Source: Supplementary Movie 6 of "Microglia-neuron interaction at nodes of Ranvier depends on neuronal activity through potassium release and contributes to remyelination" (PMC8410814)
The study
The authors image microglia, the resident immune cells of the brain, together with nodes of Ranvier, the short unmyelinated gaps along myelinated axons, in mouse and human tissue, and test what influences contacts between them.

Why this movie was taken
It is one example from a comparison of thin microglial process tips that start in contact with a node or with an internode (the myelinated stretch between nodes). It shows a cultured cerebellar slice from a CX3CR1-GFP/+ mouse, myelinated and not demyelinated. Green: GFP in microglia. Red: β1NaV-mCherry, expressed in neurons from a lentivirus; nodes are identified as non-moving red clusters along Purkinje cell axons, which are faintly red. The dashed line represents the axon. The field was chosen because a process tip touched a node at the start. The arrowhead is the authors' annotation: filled means contact, empty means no contact. Single panel, spinning-disk confocal, one stack every 30 s for 10 min (21 frames). The legend mentions a 5 µm scale bar, but none is evident in the two frames checked.

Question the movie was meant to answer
How does the microglial process tip behave over 10 min relative to the node it touches at the start?

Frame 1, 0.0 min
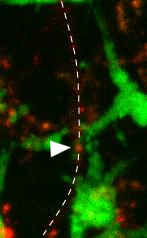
Microglia survey nervous tissue by extending and retracting fine, actin-driven processes, and here one of those processes is meeting a node of Ranvier on a Purkinje axon. At a node the myelin is interrupted and voltage-gated sodium channels are packed densely enough to regenerate the action potential. β1NaV-mCherry, a sodium channel accessory subunit, marks that site as a compact cluster on the otherwise faint axon. The exposed nodal membrane also gives a microglial tip direct access to the axon surface and to ions or other signals released there, which myelin largely blocks along the internode. The movie asks whether a tip already at the node stays or moves on; elsewhere in the brain, surveying tips typically remodel within minutes.

At the start the filled arrowhead scores contact at the nodal cluster. GFP-filled microglia lie close by: a thick process from one cell body tapers toward the axon, and thin GFP branches reach the node's flank, near a second process rising from the cell below. Which cell owns the touching tip is not clear, and at this resolution "contact" means close apposition. The other β1NaV-mCherry puncta cannot be called nodes from one frame, since some may be moving vesicles or material inside microglia.

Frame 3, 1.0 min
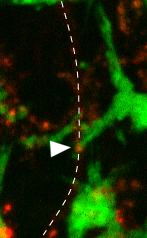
The microglial cell whose thick process tapers toward the axon now clearly holds the contact, while the cell below pulls back. The first cell's branch beside the node fills out by 0.5 min and narrows to a tip abutting the β1NaV-mCherry cluster by 1.0 min, which largely settles whose tip is touching. Over the same minute, the lower cell loses the faint GFP link that reached the node's flank, its blunt process shortens toward the soma, and its small side protrusion across the axon fades. A third process, on the far side of the axon, lengthens to reach it just above the node.

Neighbouring processes are therefore extending and retracting independently, so the slice is not simply drifting. Probably actin assembles in the advancing branches while the lower one is dismantled, though movement out of the imaged depth could contribute to the fading. The cluster stays put, as expected of a node. Whether a nodal signal or adhesion holds the tip cannot yet be told.

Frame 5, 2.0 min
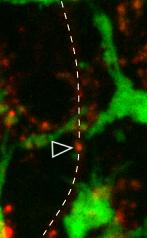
The microglial tip lets go of the node, so this contact, already under way when recording began, is not a fixed attachment; how long it had lasted is unknown. First the tip engages more: at 1.5 min its end broadens, and GFP surrounds the β1NaV-mCherry cluster's upper edge on both sides of the axon. By 2.0 min the branch has shortened to a blunt end, leaving a gap about as wide as the cluster, and the arrowhead is empty. The cluster stays in place and loses its GFP overlap, so the tip left the node, not the reverse.

Loss within one 30 s interval suggests weak or quickly released adhesion, followed probably by actin disassembly or actomyosin pulling; a thin remnant below detection cannot be excluded. The same cell's upper branch also ends more bluntly, and the lower cell's process fades further, so withdrawal is not unique to the node. The process from across the axon remains just above the node, and the retracted tip is still close enough to return.

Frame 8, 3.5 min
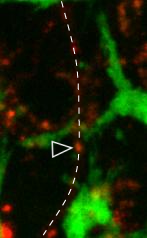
The microglial tip stays off the node but does not leave the area: the outer half of its branch fades to a faint strand at 3.0 min, then by 3.5 min shows again as a narrow process ending beside the axon, just above the β1NaV-mCherry cluster. The arrowhead stays empty. The retraction has therefore stopped short of the soma and partly reversed, probably because the branch first loses cytoplasm or actin and then pushes out a thin tip, though a shift in depth could also dim and restore it.

Meanwhile the lower cell, which had been withdrawing, sends a thin process back up by 2.5 min. At 3.0 min it reaches the node's level, about a cluster-width to the side; by 3.5 min its outer part is faint and its base wider, while its small protrusion across the axon becomes visible again. The first cell's upper branch lengthens until about 3.0 min, then is shorter and thinner. Such local reversals suggest continuing actin turnover, not cell-wide withdrawal.

The nodal cluster holds its place, while other puncta along the axon come and go, possibly as transported vesicles. A free node evidently does not force immediate re-contact.

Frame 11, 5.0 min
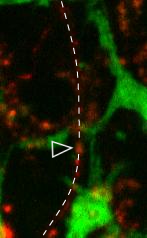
The microglial tip returns to the node only briefly: the first cell's branch thins and reaches the upper edge of the β1NaV-mCherry cluster at 4.0 min, when contact is scored, then shortens to a stub well clear of the axon by 4.5 min. By 5.0 min it has regrown as a slender process ending beside the axon just above the node, still scored as no contact. Such fast reversal suggests repeated probing with weak adhesion, probably through local actin assembly and disassembly, although thin segments may drop below detection.

The lower cell's thin process meanwhile lengthens past the node's flank and, by 5.0 min, appears to meet the first cell's regrown tip. It passes close to the cluster without scored contact, so proximity alone does not capture a process. The far-side process withdraws to a blunt end short of the axon, while the first cell's upper branch lengthens and thickens. Remodelling therefore continues both toward and away from the node, whose cluster stays put.

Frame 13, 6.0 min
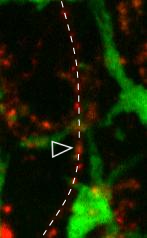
The first microglial cell withdraws again, this time without touching the node. By 5.5 min its branch has lost the outer segment that ended beside the axon, and by 6.0 min it is a bent stub with a faint tip pointing back toward the axon. Its apparent meeting with the lower cell's process has also ended, so that encounter produced no lasting link.

The lower cell's process shortens and thickens by 5.5 min, then sends out a thin tip past the node's flank by 6.0 min, probably by renewed actin-driven protrusion. A second thin process from this cell lengthens away from the axon. The far-side process reaches the axon again just above the node but becomes thinner and dimmer, perhaps by leaving the imaged depth. Contact is still scored absent, although three processes have ends nearby.

The axon itself has become busier. Since 5.0 min about six small β1NaV-mCherry puncta are visible along it per frame, against about two before, and they change place between frames; one lies against the node's upper edge at 5.5 min. The nodal cluster stays put at its usual brightness, so a focus change is an unlikely cause. Probably more channel-carrying vesicles are in transit, though 30 s intervals are too long to follow one or tell its direction.

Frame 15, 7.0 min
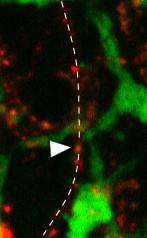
The first microglial cell regrows its branch to the node, so its withdrawal at 6.0 min was another pause in repeated probing. By 6.5 min the bent stub has become a thicker, blunt process still short of the axon. Over the next 30 s it advances to a small, rounded end just above the β1NaV-mCherry cluster, and contact is scored again. Thickening before advance suggests that cytoplasm and actin refill the branch before its tip is pushed out, probably along much the same route. The visible end flanks the node more than it covers it, so the touching part may be very fine.

The tip also meets the lower cell's process, which has thinned and dimmed by 7.0 min, so mutual contact does not exclude node contact. The far-side process stays at the axon, while the first cell's upper branch shortens. Return to the stationary node is compatible with local attraction, but the branch's short reach could also make repeat visits likely.

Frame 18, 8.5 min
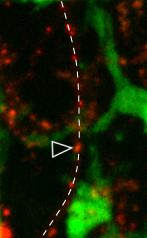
The first microglial cell holds the node for at least a minute, then lets go again, so this contact is longer than the one at 4.0 min but still temporary. As its branch thins at 7.5 min, the tip moves down beside the node. By 8.0 min the tip has broadened against the β1NaV-mCherry cluster, which overlaps more with GFP, and has merged visually with the lower cell's process. By 8.5 min the branch is a short, thick stub clear of the axon, and contact is scored lost.

Thinning during reach and thickening after withdrawal suggest that cytoplasm shifts along the branch as its actin is remodelled, so the thickening at 6.5 min need not have been preparation for advance. The lower cell's process dims and separates at the same time; mutual contact therefore did not hold either tip. The first cell's upper branch follows another course: it shortens to 7.5 min while the nodal branch reaches, then lengthens, so each retraction is local.

The nodal cluster remains fixed. At 7.5 min, as the punctum just below it disappears, the cluster brightens about 1.6-fold for one frame. A vesicle probably passed through or over the node, although that punctum's path cannot be followed.

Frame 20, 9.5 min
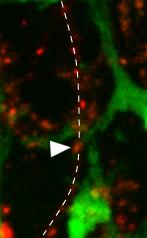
The first microglial cell returns to the node, its third return since the opening contact ended. At 9.0 min its branch is still a thick, blunt stub held clear of the axon. Within the next 30 s it draws out into a thin taper reaching the upper edge of the β1NaV-mCherry cluster, and contact is scored, although GFP over the cluster itself does not rise. Thinning again accompanies reach, as at 7.5 min, but here the base loses GFP without a matching gain near the tip. Some cytoplasm has therefore probably moved toward the soma or out of the imaged depth while actin, probably, pushes the tip forward.

The lower cell's process moves first: by 9.0 min it has lengthened past the node's flank and bent toward the axon without scored contact, then by 9.5 min it is shorter and thicker. The far-side process becomes slightly clearer just above the node, so other processes converge here.

The cluster again brightens for one frame, roughly doubling at 9.0 min when no tip is scored on it and falling back by 9.5 min. This probably reflects passing β1NaV-mCherry cargo and shows that such a pulse does not need microglial contact. Repeated return to the fixed node fits local attraction, but a short branch retracing its reach would look the same.

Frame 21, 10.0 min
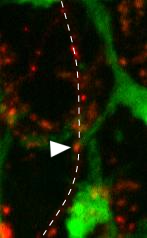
The first microglial cell keeps its tip at the node as the recording ends, so the last contact spans at least two frames and its full duration is unknown. Its branch slims at the base to roughly three-fifths of its width, while the outer part beside the node brightens and the end stays at the upper edge of the β1NaV-mCherry cluster. Total branch GFP is about unchanged, so cytoplasm probably moves outward along the branch rather than back toward the soma, although the lower cell's process may add to the signal near the tip.

The lower cell's process stands straighter and dimmer, ending beside that tip, while the far-side process dims; GFP has weakened gradually throughout the recording, so small late losses may be bleaching. The cluster stays fixed as nearby puncta shift or disappear, again separating a stable node from mobile material.

Over 10 min the same branch makes four contacts with the node, together covering 10 of 21 frames, separated by withdrawals. This is repeated revisiting, not stable anchoring. Nodal ionic or adhesive cues could bias the returns, but testing that requires many tips compared at nodes and internodes.

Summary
Microglia survey tissue by extending and retracting fine processes; in hippocampal slices this needs Arp2/3-driven actin remodelling [PMC12993954]. Here one cell's branch repeatedly probes a node of Ranvier, where the gap in myelin exposes the axon surface. The tip is scored in contact from 0 to 1.5 min, although its owner is clear only by 1.0 min, and has pulled back by 2.0 min. It returns at 4.0 min, withdraws by 4.5 min, regrows close by at 5.0 min without contact, and becomes a bent stub at 6.0 min. It touches again from 7.0 to 8.0 min, leaves by 8.5 min, and is back from 9.5 to 10.0 min.

The β1NaV-mCherry cluster stays fixed throughout, so the microglial tip makes and breaks the contacts. The same cell's upper branch and the lower cell's processes change length on their own schedules, which points to control within each process rather than whole-cell movement or drift. Adhesion is probably weak or quickly released, but neither actin nor adhesion was imaged. From about 5 min, more mobile β1NaV-mCherry puncta appear along the axon, and the cluster brightens for single frames at 7.5 and 9.0 min, probably as vesicles pass it.

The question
The tip neither stays attached nor abandons the node: it lets go and comes back three times. Contact is scored in 10 of 21 frames; the first episode began before recording and the last is cut off by its end. The opening contact (0.0 min), withdrawals (2.0, 4.5 and 8.5 min) and final contact (10.0 min) show this; the 4.0 and 7.0–8.0 min frames add the other returns.

The movie answers clearly how this tip behaves at the scored resolution. It answers only partly whether the node attracts or stabilises it. In the companion internode example (Supplementary Movie 5) contact is scored only in the first 4 of 21 frames and never again, so the returns here fit local attraction, but one example of each cannot rule out a short branch retracing its path. Contact here means close apposition: GFP clearly overlaps the cluster only at 0.5–1.5 and 7.5–8.0 min, and very fine extensions could be missed.

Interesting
1. In the later contacts the branch base thins as the tip reaches the node and thickens after withdrawal (8.0 versus 8.5 min). Cytoplasm may shift along it as actin remodels. The pattern is not general: the opening contact is made by a thick branch, and the withdrawn stubs at 4.5–6.0 min are thin. Confidence is low to moderate, since depth changes and gradual dimming of GFP could contribute. Faster volumetric imaging with F-actin and membrane reporters would test this.

2. The lower cell's process passes the node without scored contact, and its apparent meetings with the first cell's tip do not last. The far-side process also repeatedly ends just above the node. The site may attract several processes, or crowding may bring them together; confidence in attraction is low. Process-end density could be compared with matched internodes and randomised positions, then after blocking nodal activity.

3. Signal in the mCherry channel persists within the lower cell's GFP outline, from 0.0 to 10.0 min. It could be engulfed neuronal material, overlap in depth or lysosomal autofluorescence, which occurs in microglia even in young mouse brain [PMC10624656]. Confidence in its presence is high, but in engulfment low. Lysosomal labelling, orthogonal views and slices without the lentivirus would distinguish these.

4. Visible β1NaV-mCherry puncta along the axon rise from about two to about six per frame after 4.5 min, while the resting brightness of the node is unchanged. Confidence in the rise is high, but its cause is unknown, and a link to microglial contact is not shown: one nodal brightening falls in a contact (7.5 min) and one outside (9.0 min). Imaging every second would give the direction and fate of this cargo.

